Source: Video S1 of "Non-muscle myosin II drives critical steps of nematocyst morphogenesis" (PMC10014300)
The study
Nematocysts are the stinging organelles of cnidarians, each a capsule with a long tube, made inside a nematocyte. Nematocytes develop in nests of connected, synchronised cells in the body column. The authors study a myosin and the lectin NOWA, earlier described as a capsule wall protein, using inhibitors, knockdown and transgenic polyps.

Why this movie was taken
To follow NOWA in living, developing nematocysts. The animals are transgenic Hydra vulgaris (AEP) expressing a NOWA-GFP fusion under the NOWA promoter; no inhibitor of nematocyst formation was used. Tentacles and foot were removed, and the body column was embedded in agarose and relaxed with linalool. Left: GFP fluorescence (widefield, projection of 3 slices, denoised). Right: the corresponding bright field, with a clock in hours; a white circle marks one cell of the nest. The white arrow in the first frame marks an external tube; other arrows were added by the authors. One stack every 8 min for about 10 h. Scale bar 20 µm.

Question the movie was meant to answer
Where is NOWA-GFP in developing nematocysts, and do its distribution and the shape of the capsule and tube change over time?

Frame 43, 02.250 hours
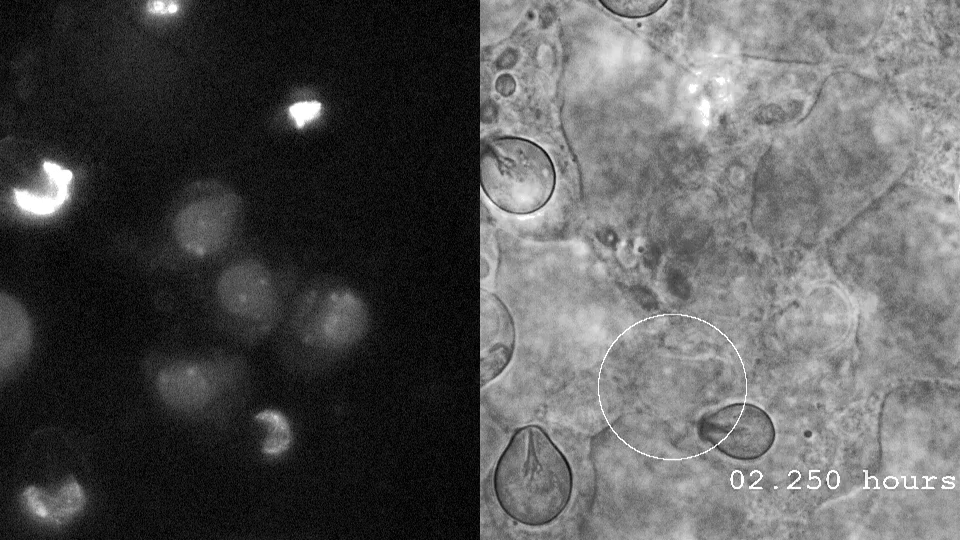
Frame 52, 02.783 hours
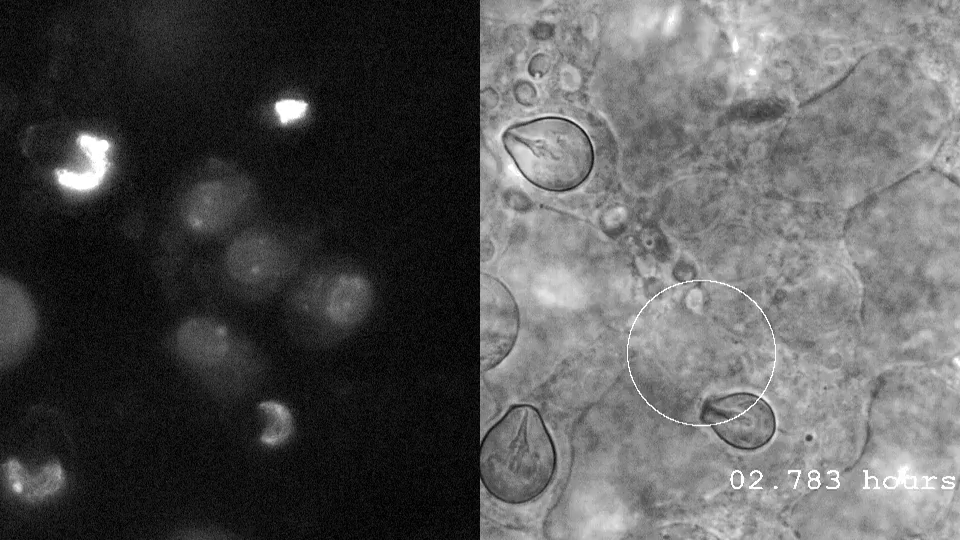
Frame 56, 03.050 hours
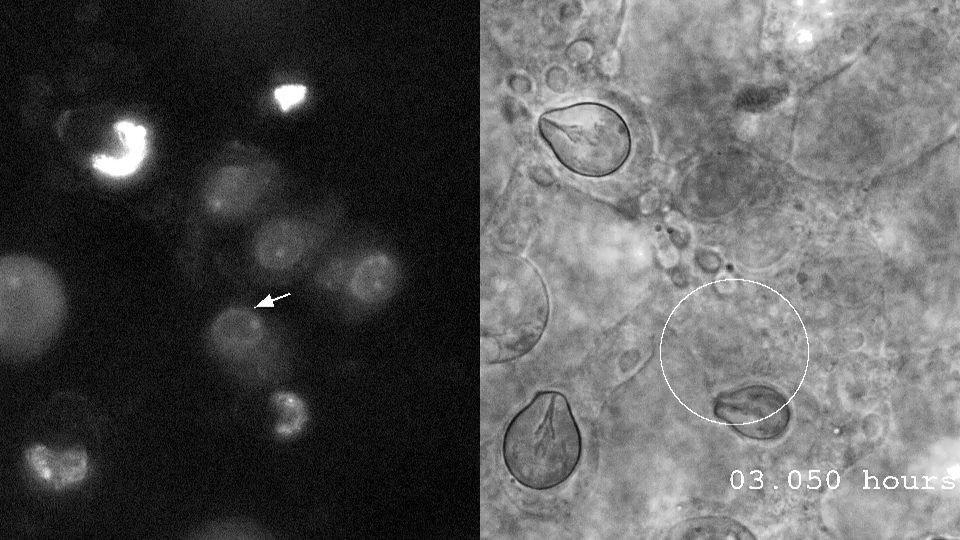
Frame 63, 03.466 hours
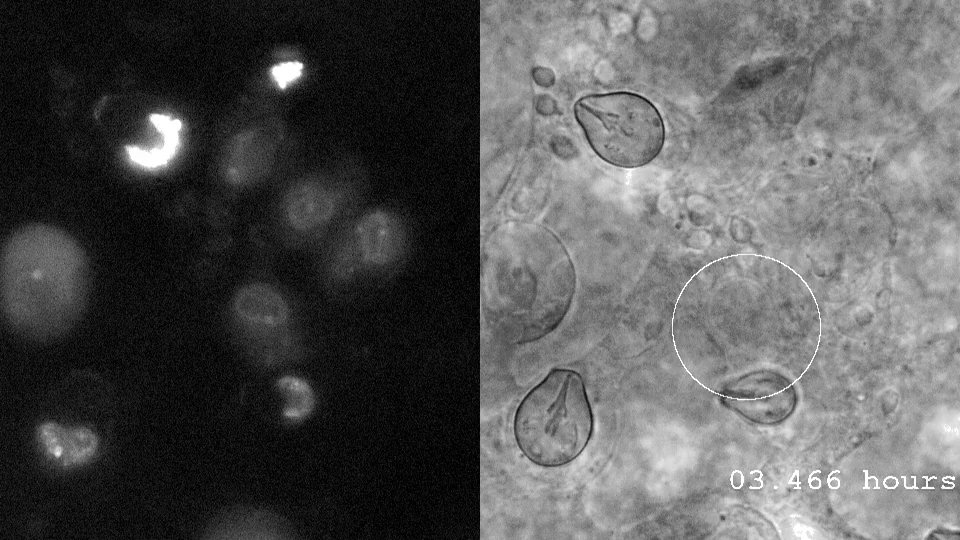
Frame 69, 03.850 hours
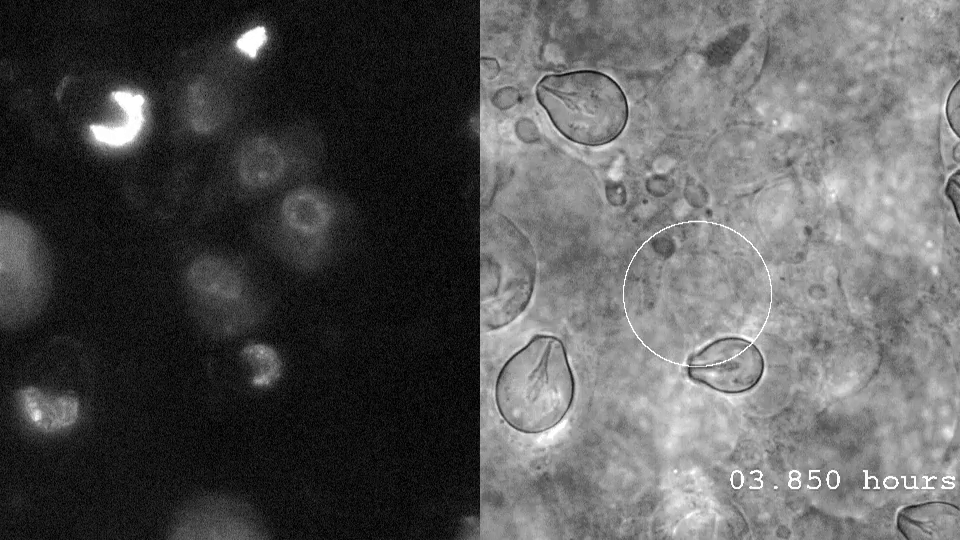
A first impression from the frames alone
NOWA-GFP leaves the even lumen pattern and forms a layer inside the capsule, not on its outer wall. Seen: four sisters are evenly filled at first. They then gain a loop, line or ring (about 2.25-3.85 h), which persists as rings, ovals or a cup to the end. In the circled cell the ring (about 9 by 8 µm) is smaller than the bright-field outline (about 11-12 µm), and mature capsules hold NOWA-GFP mainly at the base. Background: NOWA was described as a capsule wall protein. Inference: the fusion protein probably lies on or within the invaginating tube or in the matrix around it. This would make the layer an early readout of tube internalisation. Widefield cannot separate tube, matrix and inner wall face, and the outline may lie at another focal level.

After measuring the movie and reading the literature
NOWA moves onto the coiled inner stinging tube
As Hydra stinging capsules mature, the tagged protein NOWA changes from filling the capsule to forming a ring inside it, which the paper itself already shows and explains as NOWA collecting on the tube that has been pulled in and coiled.

A nematocyst is built with its tube outside; the tube is then drawn into the capsule and coiled. Where does NOWA, once called an outer wall protein, end up?

The main limits come first. This is one nest in one widefield movie with no wall or tube marker, so it cannot show that the layer is tube. By 3.85 h a clear ring is measured in only 1 of 4 sisters; the others show a faint loop or line by eye, which a circular measure cannot score. The same measure also responds to a mature capsule's cup. The capsules are not evenly filled at the start, since bright spots are present from the first frame. The observation is therefore partly confirmed.

The redistribution itself is real. In the flank sister the ring-to-centre ratio rises from 1.03 at frame 30 to 1.44 at frame 69 and 1.64 at frame 95. In the circled cell it rises from 1.05 at frame 30 to 1.75 at frame 105. The late upper-right capsule scores 1.46-1.57. All 3 of 3 capsules scored late have the layer.

The position inside the outline was measured in one cell at five times. GFP measures about 7-9 µm across against hand-read outlines of 10-12 µm. Half the difference, unaffected by a sideways panel offset, is about 1-2 µm; with a looser threshold it shrinks and at frame 116 vanishes. Mature capsules show a cup with most of the wall dark, but their GFP spills up to 1.3 µm over the inner wall edge. Registration is thus about 1 µm, and the left-right difference in the gap should not be read as biology.

The best explanation is that NOWA-GFP gathers on the coiled, invaginated tube. For this movie that is an inference. The paper ran the tests: the wall marker CPP1 lies outside the NOWA coils, an antibody shows untagged NOWA in the same place, immunogold labels the inverted tube, and blebbistatin, which spoils the tube, removes the pattern.

The paper reports it all. The movie's legend describes NOWA moving from matrix aggregates to the invaginated tubule, and Fig. S3 overlays capsule contours on this movie's GFP. The graphical abstract draws it. The reader reasoned well but rediscovered a headline result. What remains is a contrast curve and an approximate gap in one cell. Different onset among sisters is unproven, because a flat coil seen edge-on explains it equally well.

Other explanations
1) Layer on the inner wall face, about 5%. For: GFP edge within 0.5-0.8 µm of the outline on one side, below registration accuracy; haze reaches the outline at f116; very faint arcs on some mature walls. Against: offset-free mean gap 1.0-2.1 µm above halo; immunogold on the inverted tube.
2) Matrix gathered around the tube, not bound to it, about 5%; may coexist in transition. For: persistent haze. Against: NOWA stays along the tube after discharge (Fig. 4E, F).
3) Focus, projection or panel-offset artefact as the whole explanation, below 3%. For: overflow up to 1.3 µm in mature capsules. Against: the size difference does not depend on lateral offset; the layer lasts hours in several cells; Fig. S3 shows the same with the authors' own contours. These do affect the apparent onset and gap asymmetry.
4) GFP-fusion artefact, below 3%. Against: untagged NOWA gives the same pattern by antibody. The residual GFP aggregate is noted by the paper as specific to transgenic capsules.

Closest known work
Nearest: PMC10014300 (opened), the source paper: same movie, observation and interpretation, with stronger tests. Left over: only a contrast curve and an approximate gap in one cell, not a new finding. PMC4321713 (opened, passages only): Cnidoin paper; cites NOWA as part of the disulphide-linked capsule wall polymer, the older view the source paper revises. PMC9205923 (not opened, abstract only): Nematostella nematocyst architecture and firing; different animal and process. PMC4863159 (not opened, abstract only): minicollagen cysteine-rich domains in the capsule polymer.

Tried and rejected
A first radial script gave no output; rewritten. The circular metric's flat values for the circled cell at f71-95 and the upper sister at f30-78 are not counted as absence, because a line or bar is invisible to it; nor are they counted as confirmation. Protein loss was rejected because a mature capsule also dims. A constant panel offset was tested on 9 mature outlines: no consistent direction, accuracy about 1 µm. My earlier wording that mature capsules exclude an offset was too strong; they exclude only a gross one. Faint wall arcs in mature capsules not pursued: glare or blur cannot be excluded.

